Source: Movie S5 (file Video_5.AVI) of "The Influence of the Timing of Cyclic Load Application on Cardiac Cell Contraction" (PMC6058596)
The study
The authors built a microscope-mounted device that stretches cultured neonatal rat cardiomyocytes while pacing them electrically, with a controlled delay between the two stimuli, and monitor beating. Cells sit on a micropatterned soft polyacrylamide gel bonded to an elastic PDMS chamber.

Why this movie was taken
It records one condition, after 20 min of continuous cyclic stretch, with each stretch starting 25 ms before the electrical stimulus. Pacing and stretch are both 1 Hz at 25°C; stretch is about 4% strain with a trapezoid profile 160 ms wide. The bright dots are 0.2 µm fluorescent beads in the gel; their displacement reports substrate deformation. The cell itself is not described as labelled. Single panel, spinning disc confocal, 40x objective. At this magnification focus is lost during each stretch and regained afterwards. The printed clock runs from 10.02 to 13.11 s over 104 frames (about 30 ms apart). Scale bar length not known here.

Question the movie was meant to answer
When do bead movements due to cell contraction occur relative to the stretches and electrical stimuli?

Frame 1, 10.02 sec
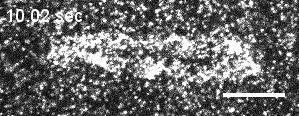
A single neonatal rat cardiomyocyte is probably spread along the elongated bright patch in the middle of the field, shaped by an adhesive micropattern on soft gel. The cell was not described as labelled, so the patch's extra brightness may come from beads gathered at or taken up by the cell, or from autofluorescence.

In cardiomyocytes generally, an electrical pulse depolarises the membrane, L-type channels admit calcium, and ryanodine receptors release more from the sarcoplasmic reticulum. Calcium binding to troponin lets myosin pull on actin, and the shortening sarcomeres drag the gel inward through the cell's adhesions. Calcium reuptake then lets the cell relax and the gel recoil. The beads report that traction, not voltage or calcium.

Here each stretch begins 25 ms before the pulse, so the rising load should coincide with excitation and early force development. Stretch can also alter filament overlap, calcium sensitivity and mechanosensitive channels, so the movie tests whether beats follow every paced cycle, and when, after 20 min of this regime.

The beads are sharp both under the cell and in the surrounding gel, so the substrate is probably between stretches. One frame without a relaxed reference cannot show whether the cell is resting or holding tension.

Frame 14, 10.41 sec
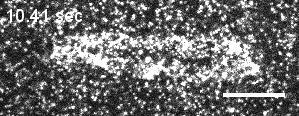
The cardiomyocyte rests for most of this interval and then begins a contraction, slowly. Beads under the cell hold steady to 10.29 s. From about 10.32 s both ends creep inward along the long axis, and by 10.41 s the beads near the two ends are about 2% closer together. The left end has moved about twice as far as the right, possibly because the right is better anchored or its gel is stiffer, but both set off within the same frame or two. Distant gel beads barely move, so this is local traction rather than stretch of the whole substrate. Crossbridges are probably shortening sarcomeres against the end adhesions.

No loss of focus precedes the pull, so no 160 ms stretch is evident in the roughly 0.3 s before it. A beat evoked by a pulse that follows stretch onset by 25 ms should not start yet, so this one may be spontaneous or off the pacing cycle. Stimuli are not marked, so the next stretch is needed to test that. The 10.02 s frame now looks like a usable resting reference.

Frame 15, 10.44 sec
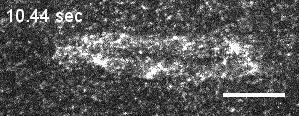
The substrate is probably now entering a stretch, with the cardiomyocyte already pulling on it. Beads blur and dim across the whole gel, including far from the cell, which fits the focus loss expected when the chamber is stretched; a beat would displace beads mainly under and near the cell. The fading says nothing about cell activity.

Both ends are drawn further inward, the left about twice as far as the right, so beads near the two ends are now about 3% closer together than at rest. The surrounding gel has hardly shifted and shows no strain of its own, so this is continued shortening by the cell rather than early substrate motion.

If stretch began near this focus loss, the pulse would follow at roughly 10.44–10.47 s, while the pull has been under way since about 10.32 s. That strengthens the case for a beat the pulse did not evoke, with load arriving on crossbridges that are already active. How far the stretch starts before focus is visibly lost is not shown, but a lag of more than 0.1 s would be needed to remove the conflict.

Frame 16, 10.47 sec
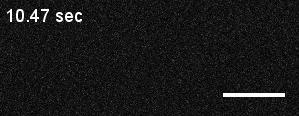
The substrate is now most likely held in stretch, with the cardiomyocyte carried out of the focal plane along with its gel. Bead signal vanishes under the cell and across the surrounding gel within one frame (about 30 ms). A beat pulls mainly on nearby gel, so this supports reading the 10.44 s blur as the start of the ramp. The cell's length and traction cannot be read here, and the darkness does not mean it has stopped pulling.

If the ramp began at about 10.41–10.47 s, the pulse falls at roughly 10.44–10.50 s, in or next to this blind period and more than 0.1 s after the ends began to move. The membrane may still be refractory from whatever started that pull, and then the pulse would add little. If the slow early pull came instead from calcium release without a full action potential, the pulse could still fire one now and add a fresh calcium transient. A 160 ms stretch should restore focus near 10.6 s, when bead positions against the 10.02 s reference can show whether the cell is still contracted.

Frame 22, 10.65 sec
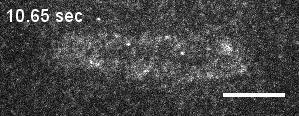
The substrate has been partly unloaded and the cardiomyocyte comes back into view strongly contracted. Beads stay lost through 10.53 s, with only a haze at 10.56 s; the footprint reappears at 10.59 s, dims at 10.62 s and is clearer by 10.65 s. Beads near the two ends are about 8% of their resting distance closer together. The distant gel shows no matching strain, so the shortening is the cell's own, probably held by crossbridges pulling through the end adhesions.

The whole field is also displaced toward the left end by about 3–4% of cell length, gel and cell alike, and drifts slightly back between 10.62 and 10.65 s. This is the chamber still returning from its stretch, not sarcomere shortening; gel beads are still soft, so the plane has not settled either. The 10.62 s dip probably has the same cause.

Force therefore rose further during the blind period, from about 3% shortening at its start. Because the pull was visible before the load, the pulse cannot have started it, although it may have added to it.

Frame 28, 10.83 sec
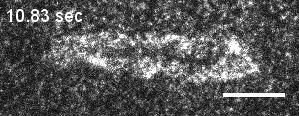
The cardiomyocyte is now relaxing from a contraction, and the gel is pulling its ends back out. Beads near the two ends stay about 8% closer than at rest to 10.71 s. They begin to separate at about 10.74–10.77 s, have covered half the distance by about 10.79 s, and by 10.83 s are within 1–2% of their resting spacing. Measured against the surrounding gel, both ends move outward, so this is real lengthening.

Over the same frames the whole gel slides back toward the right end by about 3% of cell length as the chamber finishes returning. That shared motion makes the right tip look much more mobile than the left, and it should not be counted as relaxation. The 10.71 s dimming is a brief focus loss and does not mark the relaxation.

SERCA and sodium–calcium exchange are probably clearing calcium, so crossbridges detach and elastic recoil restores length. From the first pull at about 10.32 s to half relaxation the contraction lasted about 0.46 s. Relaxation timing alone would fit a beat evoked by the inferred pulse, but the pull that preceded the load does not.

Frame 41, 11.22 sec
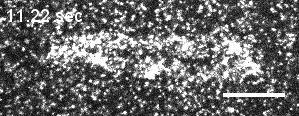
The cardiomyocyte finishes relaxing and then rests in diastole. The last 1–2% of end-to-end shortening is gone by about 10.90 s, and after that the ends and the bright clusters under the cell hold position relative to the gel to within frame-to-frame jitter. Cell and gel together still settle back by a fraction of 1% of cell length until about 11.0 s, as the chamber comes to rest. No second inward pull follows through 11.22 s, so no extra beat is evident. One quiet diastole does not tell an evoked beat from a spontaneous one.

Cytosolic calcium is probably back near its resting level, with few crossbridges attached and sodium channels recovered, leaving the cell ready to fire again. If the 1 Hz timing holds, the next stretch should be visible near 11.43 s; whether the cell pulls at the same interval before it will show if its beat is tied to the load.

Gel beads sharpen widely while the footprint's continuous glow thins, especially along its lower right margin. This is probably focus settling deeper into the gel rather than the cell edge retracting, and suggests that some footprint signal lies slightly above the gel beads, on or in the cell.

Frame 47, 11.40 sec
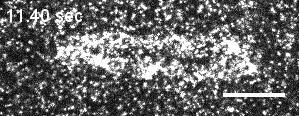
The cardiomyocyte has left diastole and is contracting again, well before any visible loss of focus. Its ends hold still through 11.25 s and start inward at about 11.28 s. Both accelerate together, the left end moving nearly twice as far as the right, and by 11.40 s beads near the two ends are about 5–6% closer together. Distant gel beads stay sharp and nearly fixed. Calcium-activated crossbridges are probably pulling the gel inward through the end adhesions; substrate stretch would separate these landmarks.

The 10.41 s pull was therefore contraction too, but this beat is not a copy of it. It starts about 0.95 s after the last one and has gone nearly three times as far by the same stage, 0.99 s later. A beat driven by a fixed 1 Hz stimulus should repeat its phase more closely.

If stretch begins near 11.43 s and the pulse 25 ms later, contraction leads the pulse by some 150–200 ms, so the pulse cannot evoke it. The cell is probably firing spontaneously at a rate close to 1 Hz. Unmarked stimuli still leave a mislabelled condition open.

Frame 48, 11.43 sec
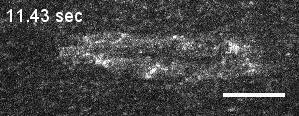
The substrate is entering its next stretch while the cardiomyocyte is already well into its contraction. Beads fade across the whole gel within one frame, as at 10.44 s, so the load recurs after about 0.99 s, consistent with 1 Hz. Beads near the two ends remain about 5–6% closer than at rest, with no clear further approach; landmarks under the cell drift slightly toward the right end, a motion partly shared with the gel. Crossbridges are probably still cycling as the load arrives, although blur limits the measurement.

Contraction began about 150 ms before visible focus loss this time, against about 110 ms in the last cycle, and the cell is nearly twice as shortened at the moment of loading. The load keeps its period while the beat drifts against it. That favours a spontaneous rhythm near 1 Hz over a beat triggered at a fixed delay, though two cycles cannot settle it. Focus loss that lags the true stretch would shift every beat equally and cannot explain the change in lead.

The footprint outlasts the gel beads, supporting a cell-associated signal slightly above them.

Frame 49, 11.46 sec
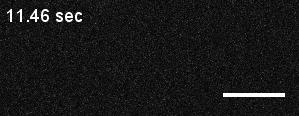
The substrate is now most likely held in stretch, which carries the cardiomyocyte out of focus about 180 ms into its contraction. Beads under the cell and in the surrounding gel vanish together within one frame, 0.99 s after the same loss at 10.47 s. The load therefore repeats to within a frame, but shortening cannot be followed here.

In the last cycle the cell began pulling at about 10.32 s, was about 150 ms into its contraction at this stage, and began relaxing only at about 10.74 s, so the held stretch fell inside the contraction. Here the load meets a cell that is further along. In muscle generally, stretching attached crossbridges briefly raises force; whether that happens here is hidden. A pulse arriving now would probably meet a depolarised, refractory membrane and add little.

Focus should return near 11.58 s. If relaxation is set by the stretch or the pulse, it should begin near 11.73 s as before; if it runs on the cell's own clock, this earlier beat should also end earlier.

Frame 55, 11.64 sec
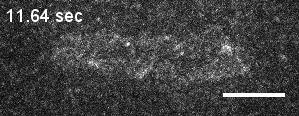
The substrate has been partly released from its stretch, and the cardiomyocyte is back in focus and just starting to relax. Beads stay lost through 11.52 s, the footprint returns at 11.58 s, dims at 11.61 s and is clearer by 11.64 s. The same sequence occurred 0.99 s earlier, so the dip is probably the chamber settling.

At 11.58–11.61 s beads near the two ends are about 8% closer than at rest, as in the first beat. By 11.64 s some of that seems to have been given back, although blur makes the size of this step uncertain. In the first beat the cell still held its full shortening at this stage.

The whole field, gel and cell, is again displaced toward the left end by about 3–4% of cell length and drifts slightly back, as it was at 10.65 s. This shared offset is the chamber not yet fully returned, so the mechanical disturbance outlasts the blind period. The darkness therefore gives stretch onset better than it gives its end. Excitation before the stretch, through spontaneous firing or a mislabelled condition, remains the simplest reading of the early pull.

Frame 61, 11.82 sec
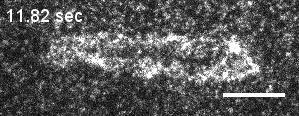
The cardiomyocyte has relaxed from its second recorded contraction, about a tenth of a second earlier in the load cycle than in its first. Beads near the two ends spread from about 7% to about 3–4% shortening between 11.64 and 11.67 s and are almost back to their resting distance by 11.73 s, where the first beat was still strongly contracted at the matching moment. The left margin moves outward while the gel holds still, so this is true lengthening. Crossbridges are probably detaching as calcium is cleared, letting the gel recoil.

The right tip and its neighbouring cluster then move toward the right at 11.73–11.79 s, but distant gel beads make the same move with no change in cell length. That step is the chamber completing its return, 0.99 s after the last one, and not relaxation.

The cell reaches half relaxation about 0.38 s after its first pull and only about 0.88 s after the same point of the first beat. The load repeats on time while the cell ends early, as it began early. This weakens a beat locked to the pulse or the stretch and favours the cell's own rhythm.

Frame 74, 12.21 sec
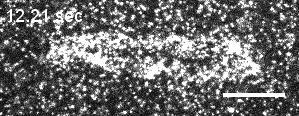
The cardiomyocyte stays in diastole for a second time. After 11.82 s the ends and the bright clusters along the footprint keep their resting spacing to within the jitter between frames; the small shared drift that remains is gel and cell settling together. The cell's own recoil was over by about 11.75–11.80 s, roughly half a second after contraction began. Cytosolic calcium is probably back near resting level, with few crossbridges attached and the membrane excitable again.

No further inward pull appears through 12.21 s, so the cell has now passed two diastoles without an extra beat. That fits a single beat per cycle from an intrinsic rhythm near 1 Hz. If that rhythm holds, contraction should start near 12.23–12.25 s; if the beat waits for the imposed cycle, it should come later, closer to the focus loss expected near 12.42 s.

The footprint glows more continuously at 12.00 s and again at 12.09 s, when the gel beads soften, and breaks into points as they sharpen in between and afterwards. This is a focus shift, not cell activity, and further supports a signal slightly above the gel beads.

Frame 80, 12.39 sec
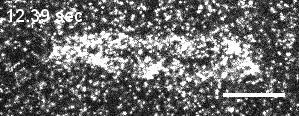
The cardiomyocyte ends its diastole and begins a third contraction, still before any visible loss of focus. The ends stay within frame-to-frame jitter through 12.33 s, move slightly by 12.36 s, and are clearly drawn together by 12.39 s, by about 2% of their resting distance. The left end moves about twice as far as the right, but both start together. Landmarks farther inside the footprint move less, and distant gel beads stay sharp and in place. Calcium has probably begun activating crossbridges, whose traction shows best where the end adhesions pull on compliant gel.

The three pulls begin at about 10.32, 11.28 and 12.35 s, so the intervals are about 0.95 and 1.07 s. The beat is close to 1 Hz but wanders against the load, which is expected again at 12.42 s. A drift of this size speaks against a fixed trigger in each cycle.

If focus is lost at 12.42 s, contraction leads it by about 70 ms here, against about 110 and 150 ms before. Even the shortest lead leaves no room for a pulse that follows stretch onset by 25 ms to have evoked this pull.

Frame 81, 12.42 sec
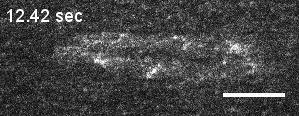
The substrate is entering its third recorded stretch, which loads the cardiomyocyte while it is still building force. Beads fade across the whole gel within one frame, 0.99 s after the same loss at 11.43 s, so the load again arrives on schedule. Beads near the two ends are now about 3% closer than at rest, up from about 2% one frame earlier. This fits continued shortening by cycling crossbridges, with a small shift toward the right end that the gel shares; blur makes the amount uncertain.

The cell is much less shortened than it was when the previous stretch arrived, about 3% against 5–6%, because this beat started later in the load cycle. Calcium release and force development take time after excitation, so the trigger came earlier than the first visible pull, about 70 ms before focus loss. A pulse 25 ms after this stretch began would come too late, unless the stretch starts well before focus is lost, and that could not explain a lead that changes from beat to beat. A spontaneous rhythm near 1 Hz fits better, perhaps nudged by the stimuli.

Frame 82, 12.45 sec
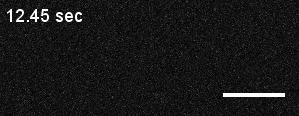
The substrate is now most likely held in its third recorded stretch, with the cardiomyocyte carried out of focus while its contraction is still under way. All bead signal, under the cell and in the surrounding gel, is lost within one frame, 0.99 s after the losses at 10.47 and 11.46 s. The device therefore repeats its load to within a frame, but the cell's length and traction are hidden.

Visible pulling began at about 12.35 s, so the cell is about 100 ms into this contraction, against about 150 and 180 ms when the two earlier loads were held. In the beating heart, myocytes lengthen mainly during filling, before they contract. Here the stretch meets crossbridges already building force, at a different point of the contraction each time, so it probably resists shortening more than it sets resting length. Focus should return near 12.57 s. Relaxation has so far shifted from cycle to cycle, so its time cannot be read from the load alone.

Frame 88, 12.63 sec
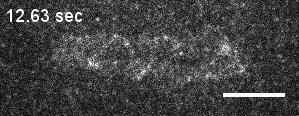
The substrate has been partly released from its third recorded stretch, bringing the cardiomyocyte back into focus, still fully contracted. Beads stay lost through 12.51 s. The footprint returns at 12.57 s, dims at 12.60 s and is clearer by 12.63 s, 0.99 s after the same steps last cycle, so the dip again fits the chamber settling.

Beads near the two ends are about 8% closer than at rest throughout, the same peak as in both earlier beats, and show no clear relaxation about 0.28 s after visible pulling began. The whole field is again displaced toward the left end by about 4% of cell length and drifts slightly back; this is the chamber returning and is shared by the gel.

At this point after focus returns, the second beat had already begun to relax while the first had not. If unloading set the end of the beat, the three should agree. The timing therefore looks more like the cell's own calcium removal than a response to release, although a smaller effect of load on crossbridge detachment cannot be excluded.

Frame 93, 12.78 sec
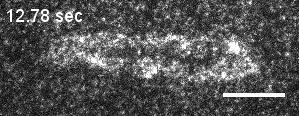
The cardiomyocyte is relaxing from its third recorded contraction, and the gel's elastic recoil is drawing its ends apart. Beads near the two ends stay about 8% closer than at rest through 12.66 s, have started apart by 12.69 s, pass halfway at about 12.70 s, and by 12.78 s are within 1% of their resting distance. Relative to the gel both ends move outward, so this is real lengthening. Over the same frames the whole gel slides back toward the right end by about 3% of cell length, which adds to the right tip's motion and hides some of the left end's.

Crossbridges are probably detaching as SERCA and sodium–calcium exchange clear calcium. Half relaxation comes about 0.35 s after the first visible pull, against about 0.46 and 0.38 s in the earlier beats, and about 1.04 s after the last half relaxation, against 0.88 s before that. The cell has now contracted once in each of three load cycles, but neither the start nor the end of its beat keeps a fixed delay from the load. That points to a rhythm near 1 Hz that is not locked to the stimuli.

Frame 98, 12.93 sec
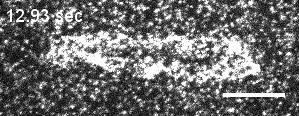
The cardiomyocyte finishes its third relaxation and settles into diastole. The last 1% of end-to-end shortening is gone by about 12.84 s, after which the spacing between the two ends stays within frame-to-frame jitter. The contraction therefore lasted about half a second from the first visible pull, much as in the earlier beats.

The right tip still creeps outward slightly, but distant gel beads creep with it by the same fraction of 1% of cell length. This slow final motion is the chamber and gel settling, not the last crossbridges letting go. Cytosolic calcium is probably approaching its resting level, leaving few crossbridges attached.

Beads brighten and sharpen under the cell and in distant gel alike, so this is focus recovering, not cell activity. No new inward pull has begun. With intervals of about 0.95 and 1.07 s so far, the next could fall anywhere from about 13.3 to 13.4 s, after the recording ends.

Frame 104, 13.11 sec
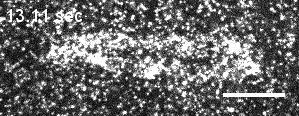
The cardiomyocyte rests in diastole through the last frames. The right tip and the bright clusters along the footprint hold position to within frame-to-frame jitter from 12.93 to 13.11 s, so the gel has essentially finished recoiling and no extra beat appears. Cytosolic calcium is probably low, with few crossbridges attached and the membrane excitable again. The footprint's glow thins toward the right end while gel beads stay sharp or sharpen, as in the earlier diastoles; this is focus settling, not the cell edge retracting.

Across three cycles the load repeats every 0.99 s, but the beat does not keep step. Visible pulling begins about 110, 150 and 70 ms before focus loss, and half relaxation comes about 0.35, 0.23 and 0.28 s after it. A pulse 25 ms after stretch onset cannot have started these contractions unless the condition is mislabelled or the stretch begins long before focus is lost, and neither explains the jitter. Spontaneous firing at a rate near 1 Hz is the most likely reading, with any influence of the stimuli on that rhythm still unmeasured.

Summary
A neonatal rat cardiomyocyte pulls on soft gel through its adhesions, and bead displacement reports that traction. Calcium presumably activates crossbridges, then its removal lets them detach and the gel recoil. The cell made three contractions, whose pulls began at about 10.32, 11.28 and 12.35 s, intervals of about 0.95 and 1.07 s. Beads faded at 10.44, 11.43 and 12.42 s and vanished one frame later, as expected when the chamber stretches, so each load reached a cell already shortened, by about 3, 5–6 and 3%. Focus returned near 10.59, 11.58 and 12.57 s with the ends about 8% closer than at rest in every beat. Half relaxation came at about 10.79, 11.66 and 12.70 s. The whole gel was also displaced toward the left end by 3–4% of cell length after each stretch and slid back about 0.3 s after focus loss; this shared motion is the chamber's, not the cell's. The cell then rested, with no extra beat, and bead positions at 13.11 s nearly match those at 10.02 s, so the recoil was essentially elastic.

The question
The movie answers this for the stretch and only by inference for the pulse. Relative to stretch, inferred from focus loss, pulling starts about 110, 150 and 70 ms earlier, and half relaxation comes about 0.35, 0.23 and 0.28 s later. The load repeats every 0.99 s, but the beat wanders against it by about 0.1 s. No pulse is marked; if it follows stretch onset by 25 ms, every contraction preceded it and could not have been evoked by it. Two companion recordings show what a followed stimulus looks like. After only 1 min of the same regime, what appears to be the same cell shows no pull before the stretch and reaches half relaxation 0.35–0.36 s after focus loss in all three cycles. Another cell, paced before any stretch, begins each beat 0.99 s after the last. After 20 min this cell is therefore most likely beating spontaneously near 1 Hz instead of following the stimuli. Late focus loss or a wrong delay could explain an early start but not the jitter. Three beats of one cell cannot show whether the stimuli still nudge its rhythm.

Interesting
1. Beat timing became irregular between 1 and 20 min of stretch that starts just before the pulse. Stretch raises spontaneous calcium release in ventricular myocytes (PMC7179564), and both stretch and release transiently speed spontaneous beating in murine cultures (PMC9541716), so repeated load may promote automaticity. I am confident of the irregularity, not its cause; time in culture or loss of capture would look similar. Calcium imaging with marked pulses, and an unstretched paced control for 20 min, would separate them.

2. The first beat starts slowly yet ends at the same delay after the load as the evoked beats at 1 min, while the second and third end earlier. A guess is that the pulse still captured the cell in the first cycle, on top of a weak early contraction, but met a refractory membrane in the others. The timing is fairly secure, the explanation is not. Voltage or calcium recording through the blind period would test it.

3. The left end is displaced nearly twice as far as the right in all three beats, although both ends start together. Adhesion, gel compliance or sarcomere activation may differ along the cell. I am fairly sure of the asymmetry once gel motion is removed. Traction mapping with labelled sarcomeres and adhesions would find its source.

